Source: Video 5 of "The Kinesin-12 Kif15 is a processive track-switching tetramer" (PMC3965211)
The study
The authors purify full-length human Kif15 (hKif15), a motor protein implicated in mitotic spindle mechanics, and its microtubule-targeting factor hTpx2 from insect Sf9 cells, and study in vitro how the motor interacts with microtubules, using TIRF microscopy and a laser trap.

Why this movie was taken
It is a microtubule gliding assay with no cells present. hKif15 is bound to the surface and fluorescent microtubules, stabilised with the non-hydrolysable GTP analogue GMP-CPP, are viewed on it. Microtubules are white; the motor is not shown in a separate colour. Single panel, one channel. The text does not give the dye, motor density or ATP concentration for this assay. Video 4 has almost the same caption and shows the same type of assay. The printed clock runs from 0.5 s to 180.0 s over 360 frames, so about 0.5 s per frame. Scale bar 5 µm; the field is about 51 µm wide.

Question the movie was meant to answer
How do microtubules behave over three minutes on a surface carrying hKif15?

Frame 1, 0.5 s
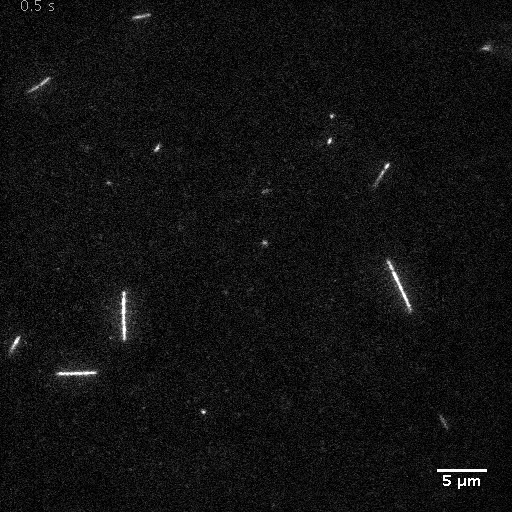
The system is a purified motor-and-track pair with the cell stripped away. hKif15, a kinesin-12, is held on the glass and is not itself seen, while fluorescent microtubules lie on top. Kinesin-12 heads use ATP to step toward a microtubule's plus end. Because the motors are fixed here, their stepping should push the filament the other way, with its minus end leading. GMP-CPP is not readily hydrolysed, so the tubulin lattice stays capped against catastrophe, and any displacement should reflect motor activity or thermal motion rather than growth or shrinkage. The assay asks whether anchored hKif15 can drive sustained transport, and how steadily, a property relevant to its proposed role in moving spindle microtubules.

At 0.5 s a sparse set of well-separated microtubules has landed. The three longest, about 4–6 µm, are straight and evenly bright along their length, so they probably lie flat within the thin TIRF layer, held at several points. Some shorter filaments are dimmer or fade toward one end, perhaps because that end is untethered and tilts away from the glass. The spots are probably very short fragments or tubulin aggregates. One frame cannot show movement, and without polarity marks neither end can be identified as plus or minus.

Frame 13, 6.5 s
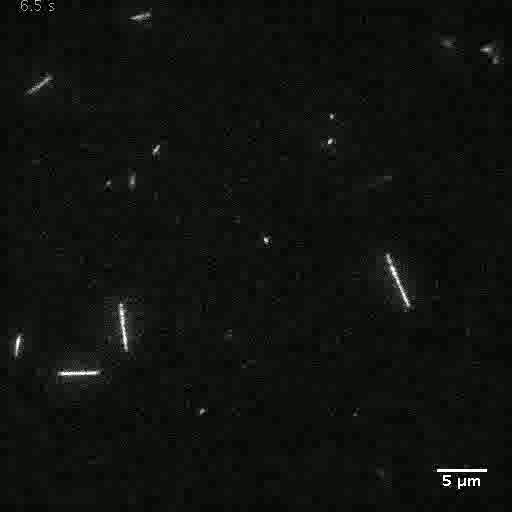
The anchored hKif15 now appears to be moving microtubules, but unevenly. The long filament on the opposite side of the field from the other two long ones slides roughly along its own axis, about 0.5 µm in 6 s, or near 0.1 µm/s. The filament lying crosswise creeps only about 0.2–0.3 µm. These headings differ while several spots barely move, so stage drift is unlikely. Slow, axial displacement fits motors stepping on the lattice, though such small shifts do not yet exclude thermal wandering.

The upright filament shifts slightly, stays nearly still until 5.5 s, then jumps almost 1 µm lengthwise and tilts by 6.5 s. That abrupt move probably reflects lost attachments and thermal slip more than stepping.

Other contacts are weak. The short filament near the edge swings back and forth, as if held near one end, and the obliquely lying one with a bright end turns, dims and leaves within about 2 s. Dim filaments also come and go, probably in solution near the glass.

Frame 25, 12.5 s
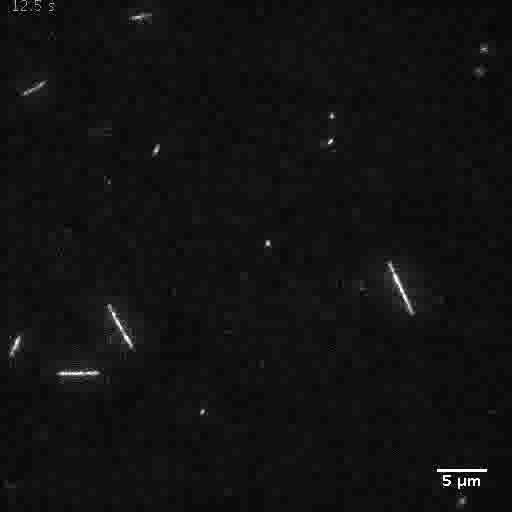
The isolated long microtubule now moves the wrong way for steady hKif15 gliding. Between 6.5 and 9 s it goes back about 0.8 µm along its own axis, rear end first, then almost pauses; by 12.5 s it lies about 0.3 µm behind its starting position, on nearly the same heading. Several spots stay put, so this is not drift. Motors that step toward one end of a microtubule should not drive it both ways, so axial thermal diffusion through loose contacts explains the two moves most simply, although a change of stepping direction cannot be excluded. The obliquely lying filament near the corner also slides roughly lengthwise, about 0.6 µm on a different heading.

The upright microtubule now swivels instead of gliding. It turns by about 20° in back-and-forth steps around a point roughly two-thirds along its length, while its centre barely moves. This supports the earlier idea of lost attachments: probably one motor, or a tight cluster, still tethers it while thermal forces turn the free arms. The short filament at the edge still pivots near one end.

The crosswise filament hardly moves, so its earlier small creep was not sustained. Inactive or opposing attachments may be holding it.

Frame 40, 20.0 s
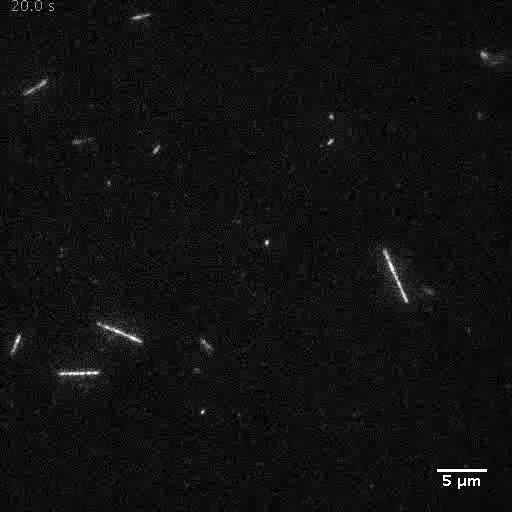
The isolated long microtubule makes its largest one-way move so far, so transport by surface-held hKif15 is possible, though not yet established. It advances about 1.3 µm along its own axis, first recovering the ground lost in its backward slide and ending about 0.9 µm ahead of where it began, while the bright spots hold their positions. Most of this comes after 15 s in bouts separated by a pause, averaging 0.2–0.25 µm/s from 15 to 20 s. A few engaged motors could produce such bouts, but thermal slips as large as the recent backward one could also add up to this gain.

The swivelling microtubule turns nearly 40° further, mostly after 15 s and with a brief partial reversal. Its successive positions still cross about two-thirds along its length, supporting a single small attachment site that lasts while its arms swing. Its lattice makes little clear progress past that point, so the site holds the filament without obviously transporting it. A stalled motor or a nonmotor microtubule-binding region of hKif15 could do this.

The crosswise filament stays put, and the oblique one near the corner makes no clear further advance.

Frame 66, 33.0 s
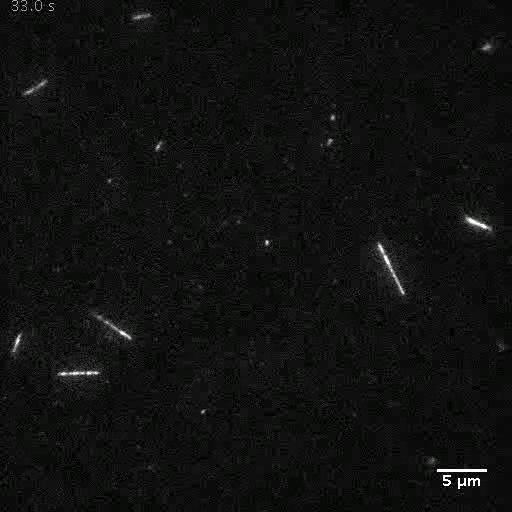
The isolated long microtubule still gains ground on the hKif15 surface, but by back-and-forth motion. It moves forward about 0.8 µm by 29 s, falls back roughly 0.4 µm by 30.5–31 s, and regains that by 33 s, a net 0.06 µm/s, while the central spot stays put. Stepping motors could supply the net bias, but reversals half as large as the gain mean that thermal slip alone might produce it.

The swivelling microtubule corrects my earlier view that its lattice stays put at the tether. It shifts lengthwise about 0.8 µm by 22 s, pauses and turns, returns by 28.5 s, then slides a similar distance the opposite way by 31 s. Its positions still cross near one surface point, so the lattice is shuttling through a small attachment. A diffusive, probably nonmotor, contact fits better than one-way stepping. By 33 s the longer arm beyond that point fades, probably lifting off the glass.

A bright short filament now lies beside the long one, perhaps newly captured. The crosswise filament remains held.

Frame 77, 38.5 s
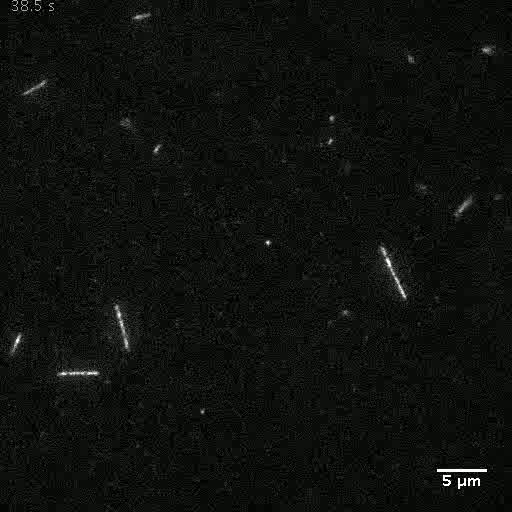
Weak, reversible attachment dominates this interval, and the isolated long microtubule loses ground on hKif15. It slips back about 0.4–0.5 µm, rear end first, mostly between 35 and 37 s, then nearly stops. Its front end dims from 34 to 35.5 s and is bright again by 36.5 s, so that stretch probably lost its contacts, lifted off the glass and was recaptured. Too few gripping contacts could explain both the lift and the backward slip.

The swivelling microtubule's faded arm brightens again by 35 s. The filament then turns about 45° between 35.5 and 38.5 s, having also slid up to 0.9 µm lengthwise since 33 s. Its positions still cross near one surface point, supporting a small contact through which the lattice can slip.

The bright short filament was at best briefly captured: it turns upright, dims and is lost by 36.5 s. The dim filament nearby at 38.5 s could be the same one returning or another. The crosswise filament remains held.

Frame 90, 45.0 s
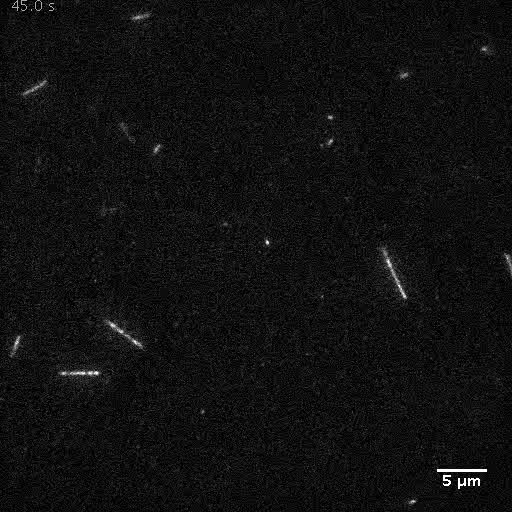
The isolated long microtubule is locked in place, while thermal motion at weak contacts dominates elsewhere on the hKif15 surface. This filament stays within about 0.1 µm along its axis for the whole 6.5 s and keeps its heading, although one end dims again from about 44 s. Such stillness after repeated forward and backward slides suggests that some contacts switch between slipping and gripping. It is probably still attached along much of its length, by motors that are stalled or opposed, or by other contacts.

The swivelling microtubule turns another 40° or so in two bouts, about 15° by 40.5 s and 20° between 44 and 45 s, with little change between. During the last turn its lattice also shifts roughly 0.7 µm lengthwise past the same surface point. That outpaces the clearest one-way movement seen earlier, so slip through a loose tether is likelier than stepping.

The dim filament at 38.5 s stays near one place, flickering and turning until 43 s, then is gone by 44 s. That suggests capture lasting several seconds, without sustained gliding. The short filament at the opposite edge swings over and back, still pivoting.

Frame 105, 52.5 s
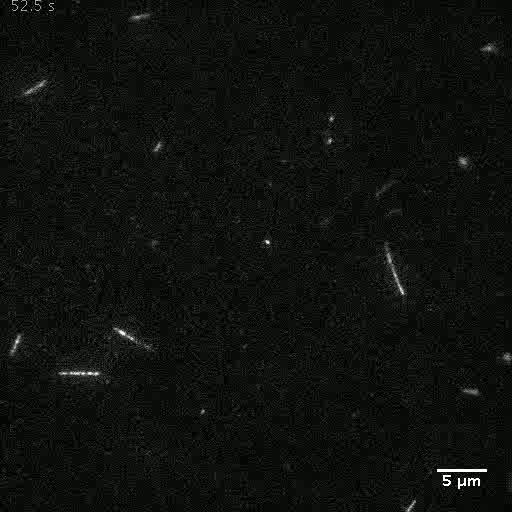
The isolated long microtubule shows that its hKif15 attachments are uneven along its length. It shifts about 0.4 µm lengthwise by 46.5 s, then its rear end holds still while the end facing the direction of that shift dims at 48.5 s, brightens at 50 s, and dims again. By 52.5 s this front stretch bends sideways. It is probably a free arm, bent by thermal forces as it meets and loses surface contacts, while the rear stays anchored. The small step could be brief motor activity or slip; no sustained gliding resumes.

The swivelling microtubule rocks over almost 30°, reversing repeatedly, and its lattice slips nearly 1 µm, mostly between 47.5 and 50 s. Its far arm fades, probably lifting off. This again fits thermal motion through a loose tether.

The crosswise filament stays fixed, so firm binding and poor transport coexist on this surface. Several short or dim filaments come and go, suggesting that capture is often brief.

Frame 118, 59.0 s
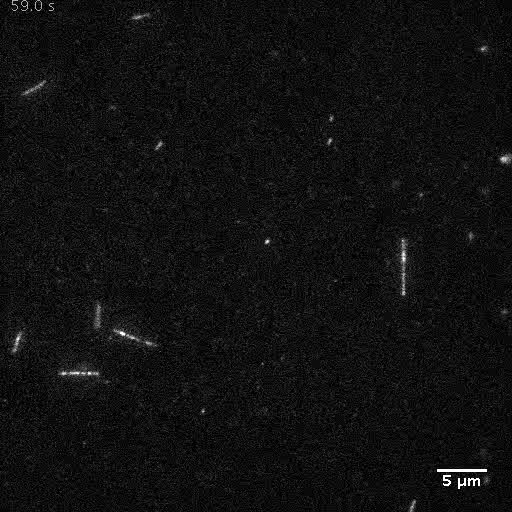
The isolated long microtubule, our best case for hKif15 transport, is now swinging from its rear end instead of gliding. Its bent front arm straightens by 53.5 s, then the filament turns about 25° in one direction by 59 s, while the rear tip ends within about 0.1 µm of where it began. The front arm dims at 54.5 s, and by 58 s only the rear stretch is clearly visible; the full length is bright again at 59 s, so the arm probably lifted and was recaptured. My 45 s view that it was attached along much of its length no longer holds: contact is now concentrated near the rear tip.

If the earlier advance was motor-driven, that tip should be the plus end, where a stepping motor would arrive; hKif15 may linger there, though a nonmotor contact would look the same.

The swivelling microtubule rocks only slightly, and its far arm becomes visible again. The crosswise filament stays fixed. An upright short filament at 59 s may be newly captured.

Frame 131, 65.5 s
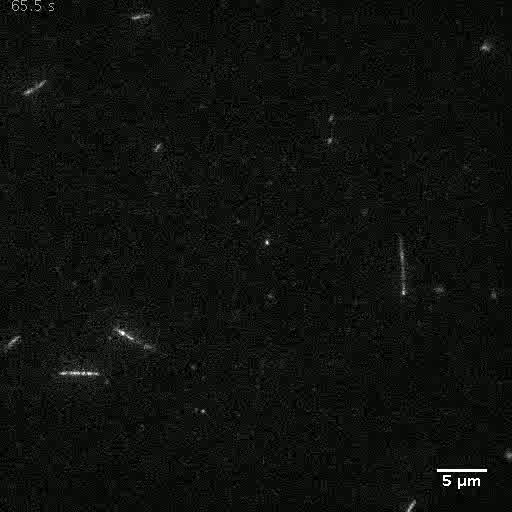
The isolated long microtubule is now held mainly at its rear tip, and hKif15 transport has stopped. The tip stays within about 0.2 µm of one spot, extending its hold to at least 13 s, while the rest dims, swings slightly one way by 61 s and then about 15° back by 62.5 s. The front arm is lost from view at 61 s and is faintly visible at nearly full length by 65.5 s. The crosswise filament stays bright and fixed, so this dimming is probably lift-off rather than bleaching. If the rear tip is the plus end, a motor there has run out of track, so resumed gliding would need new contacts farther forward. A nonmotor tether remains possible.

The swivelling microtubule turns about 10–15°, mostly by 61 s, and its far arm fades again. The edge filament pivots nearly 30°, mainly after 62.5 s.

The upright short filament was only a brief visitor, gone by 60 s. A dim filament about 6 µm long seen at 62.5 s also vanishes within a second, so landing alone does not ensure capture.

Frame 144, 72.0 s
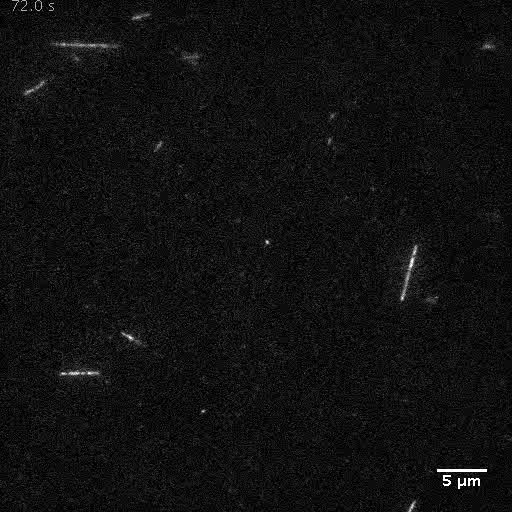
The surface newly captures a long microtubule, but hKif15 does not visibly drive it. A filament about 7 µm long lands near the corner by 66.5 s, one end bright and the other fading, and by 67.5 s it is bright along its full length. It was probably caught at one part first, then drawn down as more contacts formed. It then stays within about 0.3 µm of its place to 72 s, so even multiple contacts need not produce gliding.

The isolated long microtubule keeps its rear-tip hold until about 68.5 s, its front arm mostly dim. It then turns by 71 s and by 72 s is bright along its full length, probably recaptured. Its rear tip also slips about 0.5 µm backward, mostly after 71 s. This reversal fits thermal slip better than stepping, and shows the tip was not permanently anchored, weakening my picture of a motor stuck at the plus end.

The swivelling microtubule slides about 0.8 µm through its small contact, so that by 72 s the contact lies at, or very near, one tip. Its long arm fades from about 68 s, probably tilting off the glass, and only the stretch beside the contact stays bright. The short filament at the near edge turns and is gone by 67.5 s; the crosswise one stays fixed.

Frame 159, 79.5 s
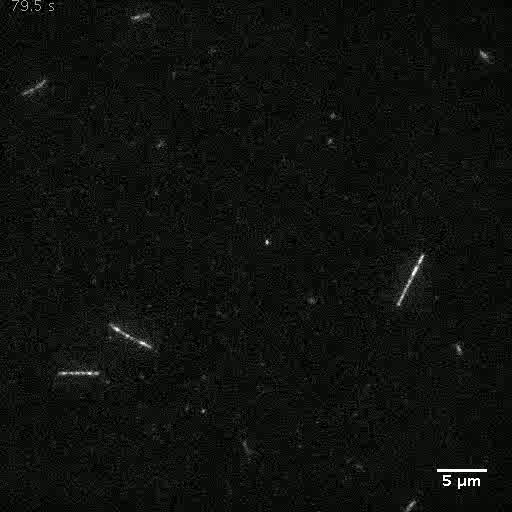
The surface loses one microtubule whole while two others are drawn close to it, so hKif15 contacts still look reversible, with no sustained transport. The 7 µm filament caught near the corner tilts slightly and dims by 74.5–75 s, then is gone by 75.5 s after about 9 s on the surface. My earlier picture of it held by multiple contacts needs tempering: those contacts were probably few or weak.

The isolated long microtubule stays bright along its length but is not pinned. It swings about 10° one way by 73.5 s, then about 20° back by 79.5 s, turning about the same surface point that had held its rear tip. Its lattice slides about 0.8 µm further backward past that point, mostly between 73.5 and 75.5 s, then stops. Rear-end-first motion is opposite to the early bouts, so thermal slip through a loose tether fits better than renewed one-way stepping.

The swivelling microtubule hangs by one tip until about 74.5 s, seen only as a short stretch. It then slides back roughly 1 µm through its contact by 76 s and shows nearly its full length by 78.5 s. Reaching a tip therefore neither released it nor trapped it.

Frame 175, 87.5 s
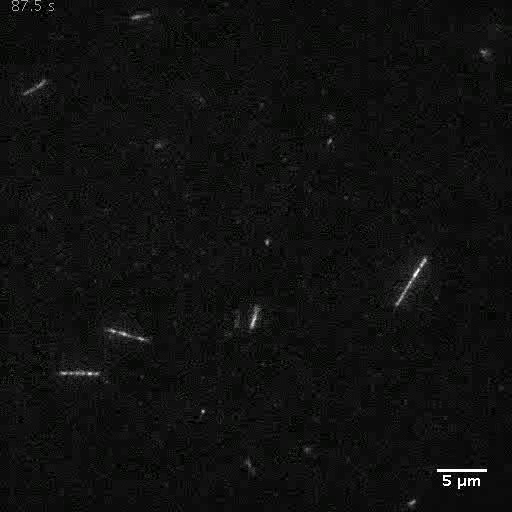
Free rotation about a small tether dominates this interval, with no sustained hKif15 transport. The swivelling microtubule turns about 40° in one direction between 79.5 and 85 s, then flips roughly 30° back by 86 s and nearly holds that angle to 87.5 s. Its positions cross at the same surface point as before, but that point now lies about a quarter to two-fifths of the way along from the end it was recently hanging by, rather than two-thirds. The lattice slips about 0.7 µm further past the contact after 80.5 s while both arms stay visible. The contact therefore acts as a loose hinge that also lets the lattice slide, leaving thermal forces to turn arms that remain close to the glass.

The isolated long microtubule turns only about 5°, by 81 s, and then holds its heading, so a second contact probably now guides it. Along its axis it drifts back about 0.6 µm between 80 and 85.5 s and regains most of that by 87.5 s. This wandering again favours slip over a motor run.

A filament about 2 µm long appears mid-field at 87.5 s, too recently to call captured. The crosswise filament remains fixed.

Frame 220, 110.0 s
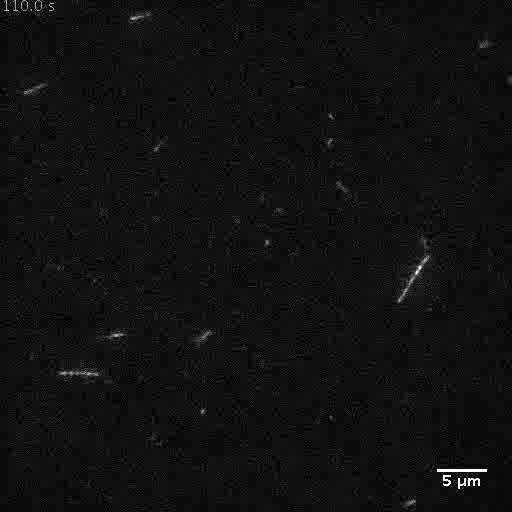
The swivelling microtubule slips through its small surface contact until that contact is at, or very near, one tip. This is the opposite tip from the one it hung by at 72–74.5 s, so the same surface point has now passed along almost the whole lattice. It swings about 50° from 91.5 to 102.5 s, then partly back by 106.5 s. Its lattice moves about 0.8 µm by 90 s, shuttles to and fro by up to 1 µm until 103 s, then runs about 1.4 µm by 106.5 s, a net shift near 2.6 µm. Travel to both tips fits one-dimensional thermal diffusion through a loose tether better than stepping toward one end. By 110 s only the stretch beside the contact is clear, so the long free arm has probably lifted off.

The isolated long microtubule creeps about 0.5 µm forward by 98.5 s, slips back about 0.5 µm between 106 and 108 s, then regains that by 110 s on a constant heading. The crosswise filament stays fixed. The short mid-field filament is gone by 91.5 s, and later short visitors also leave within seconds, so most encounters still do not lead to stable capture.

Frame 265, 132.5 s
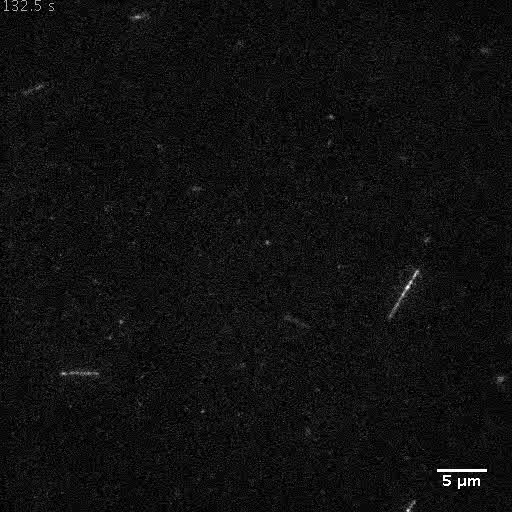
The isolated long microtubule makes its largest single excursion, but backward, so this is not renewed hKif15 gliding in the earlier direction. It moves about 1.8 µm along its axis by 121.5 s, rear end first, with some 1.4 µm of that between 116.5 and 119 s (about 0.55 µm/s, more than twice the pace of the 15–20 s bouts). It then wanders by 0.3–0.6 µm and ends about 1.5 µm behind its 110 s position. A bright patch on its lattice moves with both tips, so the whole polymer slides, while the surface spots and the crosswise filament hold their places. Its heading barely changes, so at least two contacts probably guide it. Anchored motors of one polarity should not push it in both directions at different speeds; axial thermal slip through contacts that hold but do not grip fits better, although a reversal of stepping is not excluded.

The swivelling microtubule hangs by its held tip: its long arm shows at about 113.5, 125–127 and 130 s, turned by 10–15° between views, and dims in between, probably tilting out of the TIRF layer. By 132.5 s only small spots remain there; it may be standing nearly upright or may have let go. Other short visitors leave within seconds.

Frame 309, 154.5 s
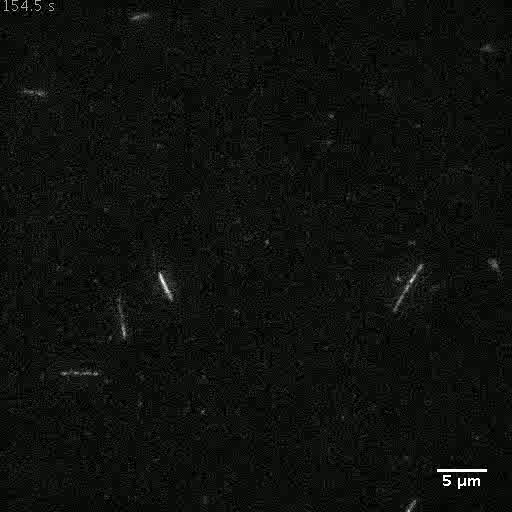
The isolated long microtubule reverses again, so its motion on hKif15 still looks like wandering along its own axis. It drifts about 0.6 µm further backward by 145 s, then comes forward about 0.8 µm by 148 s and a further 0.4 µm or so by 154.5 s, with little turning. The crosswise filament and several surface spots hold still, so this is not drift. A few motors stepping could give the forward part, but axial thermal slip explains both directions.

The swivelling microtubule probably never left. A short stub shows near its holding point by 145.5–147 s, a fading arm beside it at 149 s, and a filament of about 4 µm extends from there by 154.5 s, brightest at one end. It had probably tilted steeply out of the TIRF layer, still tethered by a tip; a new filament landing there is less likely.

The oblique filament near the corner, almost motionless since about 20 s, swings about 30° between 145 and 146.5 s, so a long-held filament can suddenly lose part of its attachment. A short filament beside the long one is held from about 137 to 153 s, turning slightly without gliding, then lost: capture without transport again.

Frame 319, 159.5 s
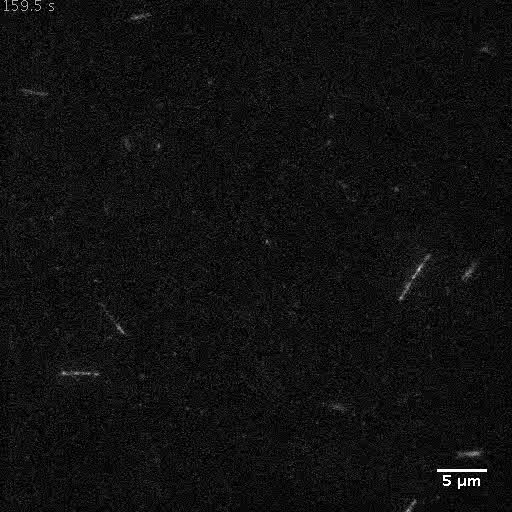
The isolated long microtubule moves forward again, retracing most of the backward excursion it made near 117–121 s. Both tips move about 1.2 µm along the filament's axis in 5 s, averaging near 0.25 µm/s, similar to the bouts around 15–20 s. Progress is modest until 158.5 s, then roughly 0.5 µm comes in the last second. Its heading hardly changes and the crosswise filament stays put, which argues against drift and favours several guiding contacts. Surface-held hKif15 could be pushing it, but a return over ground recently lost is equally expected of thermal slip along its axis, so speed in one bout cannot identify the cause.

The swivelling microtubule supports the revised reading that it stayed tethered by a tip. Its free arm dims, reappears by 158 s and swings about 30° by 159.5 s, mostly after 157 s, while the bright end moves less than 0.5 µm. One small contact acting as a hinge would explain this.

A bright 3 µm filament nearby turns one way, then back, and is gone by 157 s, so it was never firmly captured. Another short filament near the corner, seen from 157 s, turns crosswise and remains, perhaps newly caught.

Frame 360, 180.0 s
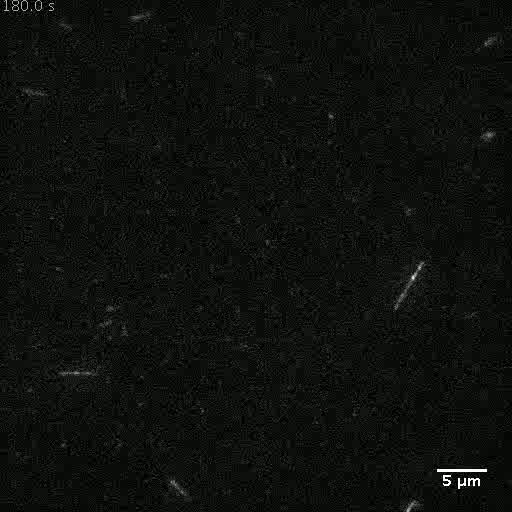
The record ends with the isolated long microtubule going back and forth on surface-held hKif15, then locking in place. It moves forward about 0.4 µm to 160.5 s, back about 0.8 µm by 163 s, forward a similar distance by 166 s, then back about 1.5 µm by 171 s, on a steady heading. From 172.5 s it stays within about 0.1 µm. The net change since 159.5 s is about 1 µm backward, undoing most of the previous forward move. The surface point about which it had turned lies nearly as far from its rear tip now as at the start, about 1.7 µm, so three minutes of sliding leave almost no net transport. Thermal slip along its axis, interrupted by periods of gripping, fits this better than motor drive; the final lock probably reflects stalled motors or other firm contacts.

The swivelling microtubule is clear until about 168.5 s, then shrinks to a stub at its holding point, still faintly seen near 177 s, and to spots at 180 s. It has probably tilted upward again, as before, though detachment remains possible.

The short filament near the corner, which I thought perhaps newly caught, is gone by 163 s. Another beside the long one turns and is lost by 169.5 s. The crosswise filament is still essentially in place, so firm holding, brief capture and reversible sliding coexist to the end.

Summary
HKif15 held on glass should use ATP to step toward a microtubule's plus end, pushing the filament minus end first. Here the microtubules are tethered and slide reversibly instead. The isolated long microtubule moves along its axis in both directions: about 0.8 µm back at 6.5–9 s, forward until it hangs by its rear tip at about 50–71 s, back until 76 s, 1.8 µm back by 121.5 s, forward by 160 s, and back again by 171 s. It turns about a single surface point and ends with that point almost the same distance from its rear tip as at the start, so net transport is close to zero.

The swivelling microtubule behaves alike. One surface point, fixed to within about 0.1 µm, passes along nearly its whole lattice, to one tip by 72 s and to the other by 106.5 s. It then hangs by that tip, tilting in and out of view; only a stub and faint spots remain at the end. The crosswise filament stays fixed, and most visitors leave within seconds.

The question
The movie gives a clear description but not a mechanism. Over three minutes, microtubules on this surface are held, swivelled, briefly captured and slid to and fro; sustained one-way gliding is not seen. The 0.5 and 33 s frames show the long microtubule displaced forward along its axis while the crosswise filament and surface spots hold still, which rules out drift. The 110 and 121.5 s frames show it displaced about 1.8 µm the opposite way, and by 180 s the net displacement has vanished. Its mean squared axial displacement grows roughly in proportion to time, as in diffusion with a coefficient near 0.03 µm²/s, whereas that of the crosswise filament stays flat at the measurement error. Forward bouts of 0.25 µm/s are no larger than such diffusion would produce. Brief motor stepping may still contribute, but without polarity marks or ATP-free and motor-free controls it cannot be separated from thermal slip.

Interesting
1. The long microtubule alternates between free axial sliding and locking: it stays within about 0.1 µm at 37–45 s and again after 172.5 s, too still for diffusion at its average rate. Contacts may switch between a slipping and a gripping state, perhaps with the nucleotide bound to the motor heads. I am very sure of the reversals and pauses, unsure of the cause. Polarity-marked microtubules, compared in ATP, ADP and AMP-PNP, would test it.

2. The swivelling microtubule diffuses through one small contact to either tip without promptly falling off. A nonmotor site could be the hinge: Kif15 has been reported to have an ATP-independent microtubule-binding site in its first coiled coil besides the motor head (PMC5405935). I am confident of the tethering, not of the molecule. Labelled motor, truncations lacking that region and a motor-free surface would help.

3. The crosswise microtubule barely moves for three minutes while its neighbour swivels. It may sit on inactive or opposing motors, or stick nonspecifically to the glass. I am very sure it is held, unsure why. Varying motor density, imaging labelled motors beneath it and pulling filaments with a laser trap could distinguish these.

